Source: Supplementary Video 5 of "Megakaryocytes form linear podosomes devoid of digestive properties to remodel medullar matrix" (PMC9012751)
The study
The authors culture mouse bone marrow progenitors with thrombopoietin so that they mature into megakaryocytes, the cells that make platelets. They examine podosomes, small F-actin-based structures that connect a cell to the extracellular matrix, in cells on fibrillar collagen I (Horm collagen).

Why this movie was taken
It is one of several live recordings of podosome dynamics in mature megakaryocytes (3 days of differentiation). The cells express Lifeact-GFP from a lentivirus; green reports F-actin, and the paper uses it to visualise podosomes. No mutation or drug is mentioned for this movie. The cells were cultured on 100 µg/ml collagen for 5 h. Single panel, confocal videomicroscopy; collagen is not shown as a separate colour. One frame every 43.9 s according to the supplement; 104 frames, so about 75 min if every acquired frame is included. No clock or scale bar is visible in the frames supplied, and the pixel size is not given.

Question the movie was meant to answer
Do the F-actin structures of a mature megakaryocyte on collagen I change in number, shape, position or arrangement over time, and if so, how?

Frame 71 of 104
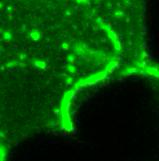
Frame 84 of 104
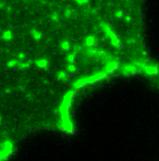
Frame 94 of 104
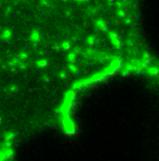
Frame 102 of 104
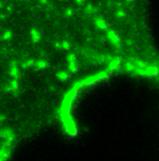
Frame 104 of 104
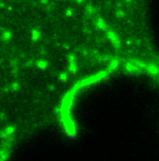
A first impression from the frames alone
A short actin segment changes partners: from the outer band to the inner band and back into one continuous band. Seen: at frame 77 the stretch beside the waist is continuous with the outer part. At frame 80 it is a short separate segment. At frames 83-84 it is joined to the inner part and the gap lies farther out. At frame 95 a small round bead stands out at this end of the inner part, beside the gap, and by frame 98 the gap is bridged there. Inference: the band is made of modules about one core long, with joints that open and close independently, and gaps are refilled by an intermediate bead rather than by even extension. This is stronger evidence for linked cores than the constrictions alone, and suggests fission and fusion are one joint-level process.

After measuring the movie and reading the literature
A piece of actin band switches neighbours
In one platelet-forming cell on collagen, a roughly one-micrometre stretch of a long actin adhesion was joined in turn to the inner half of the band, the outer half and the inner half again, as gaps on either side of it opened and closed.

Mature megakaryocytes on collagen build long actin bands, linear podosomes, by joining smaller podosomes. The first reader saw a short stretch at mid-band change from the outer to the inner half and inferred a chain of core-sized units with independent joints.

The event is real, but it is one event in one cell. At frames 69-71 the break lies about 48 px from the outer tip, so the stretch belongs to the inner half. By frames 74-79 the break lies at 55-60 px and the stretch belongs to the outer half. At frame 80 breaks at 46.5 and 60.5 px isolate it; by frame 82 the inner break has filled and it is inner again. The outer break stays at 46-48.5 px until it fades at frames 98-102. Drift and noise do not explain this.

The explanation is only partly supported. Nothing here marks podosome cores or collagen, and 66% of band samples are saturated, so the units cannot be seen. Frames 80-82 look like joints opening and closing. Frames 74-78 do not fit fixed joints at 47 and 60.5 px: one end grew as the facing end shrank. Yet the gap nearly closed at frame 73 and then paused near 55, 57.5 and 60 px, so several closely spaced sites opening in turn remain possible; that fit was not run. The stretch is about 1.4 µm, longer than most dots. The frame-95 bead is not a new bridge but the end of the inner half, set off by a second dip.

Two of three candidate places reopened, near 47 and 85 px; the original fusion point at 63-69 px did not, although the band thins nearby. One of four other movies, Video 3, shows one named exchange, with gaps at two places and none inside the unit; its left gap drifted, so the places are not strictly fixed. Video 6 shows bead rows with persistent gaps, some spread in position, but no traced exchange.

The paper reports fusion, nucleation and fission, and its Fig. 3a top row displays reversible joining in Video 3 without naming it. Splitting and merging of podosome cores is already named in dendritic cells, and the osteoclast sealing zone is known to consist of grouped cores. What is left is the detailed history of one stretch, plus a possible half-micrometre shift of a gap, seen once. Unsaturated imaging with collagen and a core marker would decide between end turnover, fibre shape and linked cores.

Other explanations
1. Continuous actin cable with local thinning that shifts (0.2). For: dip position changes at f74-80; saturation hides the interior. Against: repeated opening at s=46-50 and 82-88 in this band and at two places in Video 3. Not excluded.
2. Fibre bend, crossing or height (0.12). For: s=47 lies at the bend and a row of dots runs toward it. Against: the gap moves to 60 and back while the band hardly moves. Collagen not imaged, so untested.
3. A preserved module handed from outer to inner part (0.06). For: the isolated piece at f80. Against: it was in the inner part at f69-71, and the facing ends changed length at f74-79.
4. Noise, drift or compression (0.02). Against: about 20 frames of one gap, drift <=0.5 px, control stretches without dips.

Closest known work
Nearest: PMC9012751 (source, opened): fusion, nucleation and fission of linear podosomes in the same movies. Left as new: only the fate of one stretch (inner, outer, inner) and where the gaps recur or shift. 
PMC5062568 (opened, passages): dendritic-cell podosome clusters; names splitting and merging of cores and shows directional actin flow; no linear band.
PMC9255968 (opened, passages): osteoclast sealing zone as groups of synchronised actin cores, with core 'fusion' in belts; no partner exchange in passages read.
PMC1779809 (opened, passages): podosome clusters by fission; debate over fusion into a sealing zone.
PMC5765046 (opened, passages): myosin-linked fission of whole rosettes.
PMC12364889 (opened, passages): 2025 review by a source author; alignment and fusion only in passages read.
PMC8130409, PMC3037472 (opened, passages): nothing closer. PMC6858452: abstract only.

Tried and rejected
- Toggling of fixed joints at 47.2 and 60.5 during f74-78: rejected by fits. Not rejected at f70 or f79-81. Freely placed or more closely spaced sites: not fitted.
- Drift or whole-band sliding: rejected.
- Reopening at the first fusion point s=63-69: no break (minimum 231, 3 frames below 240), though the band narrows near there.
- Random gap positions in Video 6: variance 362 vs 95% null 22. Weak test: the histogram covered s=0-74 of 144 px, and shifting frames independently rejects for any gap that merely persists, so it does not prove joints reopen. Main movie: too few events for a p value.
- Single-dip fit fails at f80-81 (rms 12.2, 7.5), where two dips coexist.
- Counting cores: not possible with saturation.

